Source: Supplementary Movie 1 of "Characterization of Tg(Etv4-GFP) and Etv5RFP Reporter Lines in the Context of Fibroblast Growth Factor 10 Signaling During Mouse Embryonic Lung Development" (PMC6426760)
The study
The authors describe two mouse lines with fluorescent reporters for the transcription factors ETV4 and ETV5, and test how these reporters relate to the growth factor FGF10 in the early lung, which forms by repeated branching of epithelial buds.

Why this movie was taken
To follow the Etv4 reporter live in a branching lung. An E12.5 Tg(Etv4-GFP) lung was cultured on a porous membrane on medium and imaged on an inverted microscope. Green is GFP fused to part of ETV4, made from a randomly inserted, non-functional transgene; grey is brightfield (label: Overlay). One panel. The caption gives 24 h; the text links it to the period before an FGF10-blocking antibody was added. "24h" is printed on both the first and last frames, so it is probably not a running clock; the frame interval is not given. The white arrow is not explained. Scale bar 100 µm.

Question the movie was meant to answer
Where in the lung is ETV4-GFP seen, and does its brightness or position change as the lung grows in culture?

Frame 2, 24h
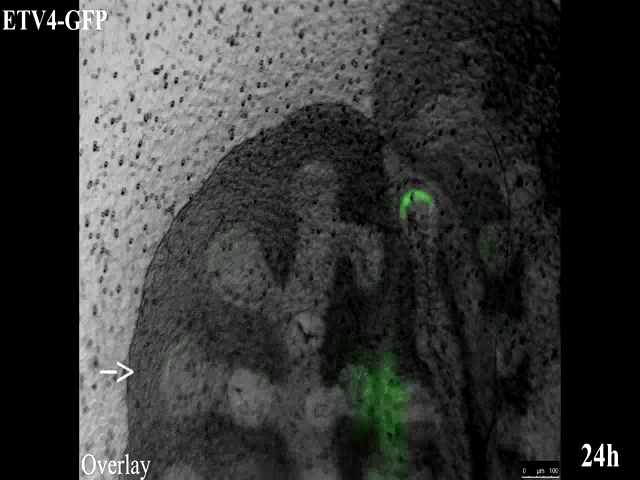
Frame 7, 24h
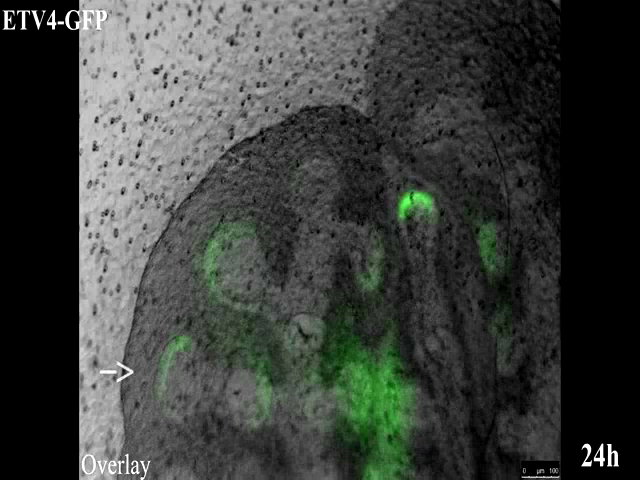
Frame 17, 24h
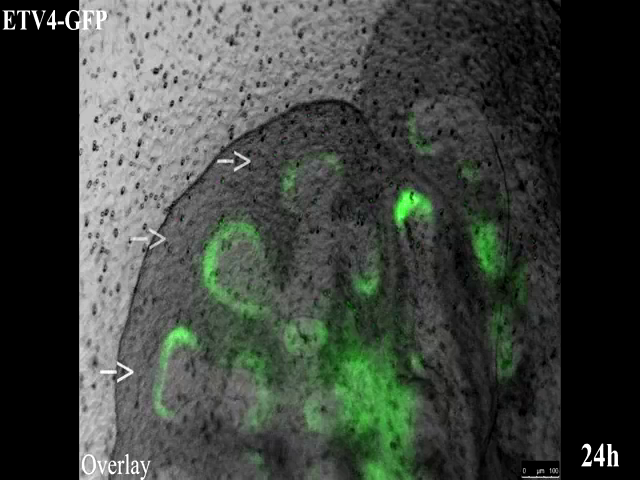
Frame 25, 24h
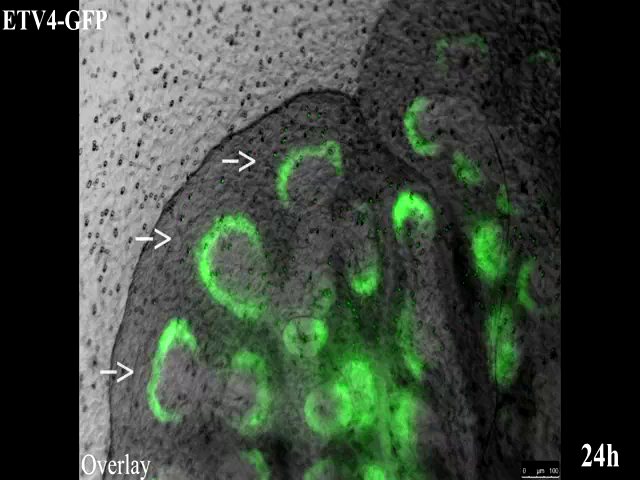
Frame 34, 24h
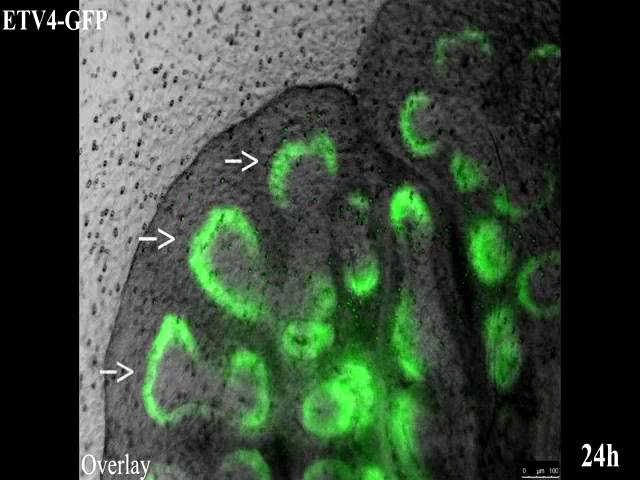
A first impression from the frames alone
The first and brightest ETV4-GFP tip hardly advances while tips on both sides move far past it. Seen: the elongated tube's cap is the strongest early signal, yet its tip stays at nearly the same level to the end, with only a small sideways shift. Over the same frames the apical bud and lobe margin advance by well over 100 µm, and the neighbouring lobe's bud also advances. The tube's cap also shrinks late and shows no cleft. Established: FGF10-FGFR2b signalling promotes outgrowth and induces Etv4. Inference: strong reporter signal is not sufficient for net advance here. The tip may be confined at the fissure, short of permissive mesenchyme, carrying stable reporter from an earlier response, or growing in depth. The notes treat signal and advance as broadly linked and do not mention this exception.

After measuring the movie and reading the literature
Brightest lung tip barely advances beside its neighbours
In one cultured mouse lung, the one airway tip that was brightest early for ETV4-GFP advanced only about 30 µm in a day while its stem more than doubled in width; the large neighbouring lobe's apical tip advanced about 160 µm together with that lobe's free edge.

FGF10 from tissue near the lobe surface is thought to draw lung tips outward and switch on Etv4. The first reader saw a tip that seems to break the link: brightest first, hardly moving.

Two limits come first. This is one tube in one lung, with no replicate in the other movie. And the cause is untested: no depth data or separated lobes, and my test for passive spreading did not settle it. A fit to ten other tissue points predicts 77 µm of advance for the tube tip, against 23 observed, but the fit misses other points by up to 77 µm.

What is seen is solid. Membrane pores stay put. The tube tip advances 27-33 µm in about 24 h at three thresholds; the apical tip advances about 159 µm. Of ten bud windows, the tube is brightest early, 109 against 34 or less. Its stem widens from 21-29 to 57-67 px, so it is not inactive.

Two parts of the finding need narrowing. The tube is not uniquely slow: of nine tracked buds, three moved less, including two in the adjoining lobe at its level. So tips on both sides do not all pass it. And its cap shrinks only from a mid-film peak; all ten windows peak at frames 32-49 and then dim.

The best reading is lack of room, a little under even odds. What looks like its lobe edge lies about 33 µm ahead of the tip at the start. The apical bud has about 150 µm ahead, and keeps 142-159 µm as tip and margin travel together. So the contrast is largely between a lobe front that moves and one that does not. That also cuts against a simple gap rule, since the apical gap is constant too. A slow central zone in a spreading explant is the main rival; growth in depth remains open. Leftover GFP is less likely, although the brightening that argues against it is shared by all buds.

The source paper shows this tube in Fig 3B without comment, and links GFP to tips of growing buds. All six figures and the supplementary figure were viewed. The nearest paper opened already states that cultured buds stop near the mesothelium while enlarging; a model ties FGF10 flux to that distance. What remains is one example in which a bright Etv4 tip was not an advancing tip. Across nine buds, no significant link between early brightness and advance was found (Spearman -0.52, p = 0.15).

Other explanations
1. Uneven spreading of the explant, with the tube in a slow central zone (about 30%). For: 3 of 8 other buds, all inner or interlobar, move even less; the affine residual is within error. Against: the predicted advance is three times that observed, and a small bud next to the tube moves at least 80 µm. May act together with confinement.
2. Growth along the optical axis (10-15%). For: single-plane widefield. Against: the tube and cap stay in profile. Untested.
3. Stable GFP from an earlier response (5-10% as main cause). For: in Fig 3B the cap is bright 9 h after the antibody and dim at 15 h. Against: the cap gains area and brightness until about frame 32 while stationary; but all ten windows rise to a peak at frames 32-49, so this rise may be global (focus, accumulation, display) and is weak evidence.
4. Drift or threshold artefact (<3%): pores are fixed and thresholds agree.

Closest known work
Nearest: PMC3402475 (Blanc 2012, passages opened): lobes have competing interfaces, thin edges restrict branching, and buds in cultured lungs stop at the sub-mesothelial area while enlarging (citing Unbekandt 2008, not opened). Same: advance limited near a lobe edge. Left as new: only one live example with an FGF-response reporter bright on the slow tip.
PMC3353953 (Clement 2012, passages opened): FGF10 flux depends on distance to mesothelium; tips keep a fixed distance. Same as the constant apical gap. Differs: a model where more flux means faster growth.
PMC8126414 (Conrad 2021, passages opened): elongation bias is independent of FGF signalling gradients; FGFR inhibition lowers overall growth. Differs: no bright stalled tip.
PMC11364422 (passages opened): ERK rises with curvature, so a narrow tip may be bright for that reason. Isolated epithelium.
PMC6156511 (abstract only): tip cells migrate faster through FGFR2-ERK.

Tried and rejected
Drift and threshold as causes: rejected. Spreading: tested with a leave-one-out affine fit, not rejected. Negative brightness-advance link: not significant. Movie 2 as replicate: rejected. Tube tip-to-edge gap: automatic cap detection failed after about frame 30, so only the bands and the frame 3 reading remain. Late absolute cap brightness: not used, display clips. Width at y 240: unstable, not used.

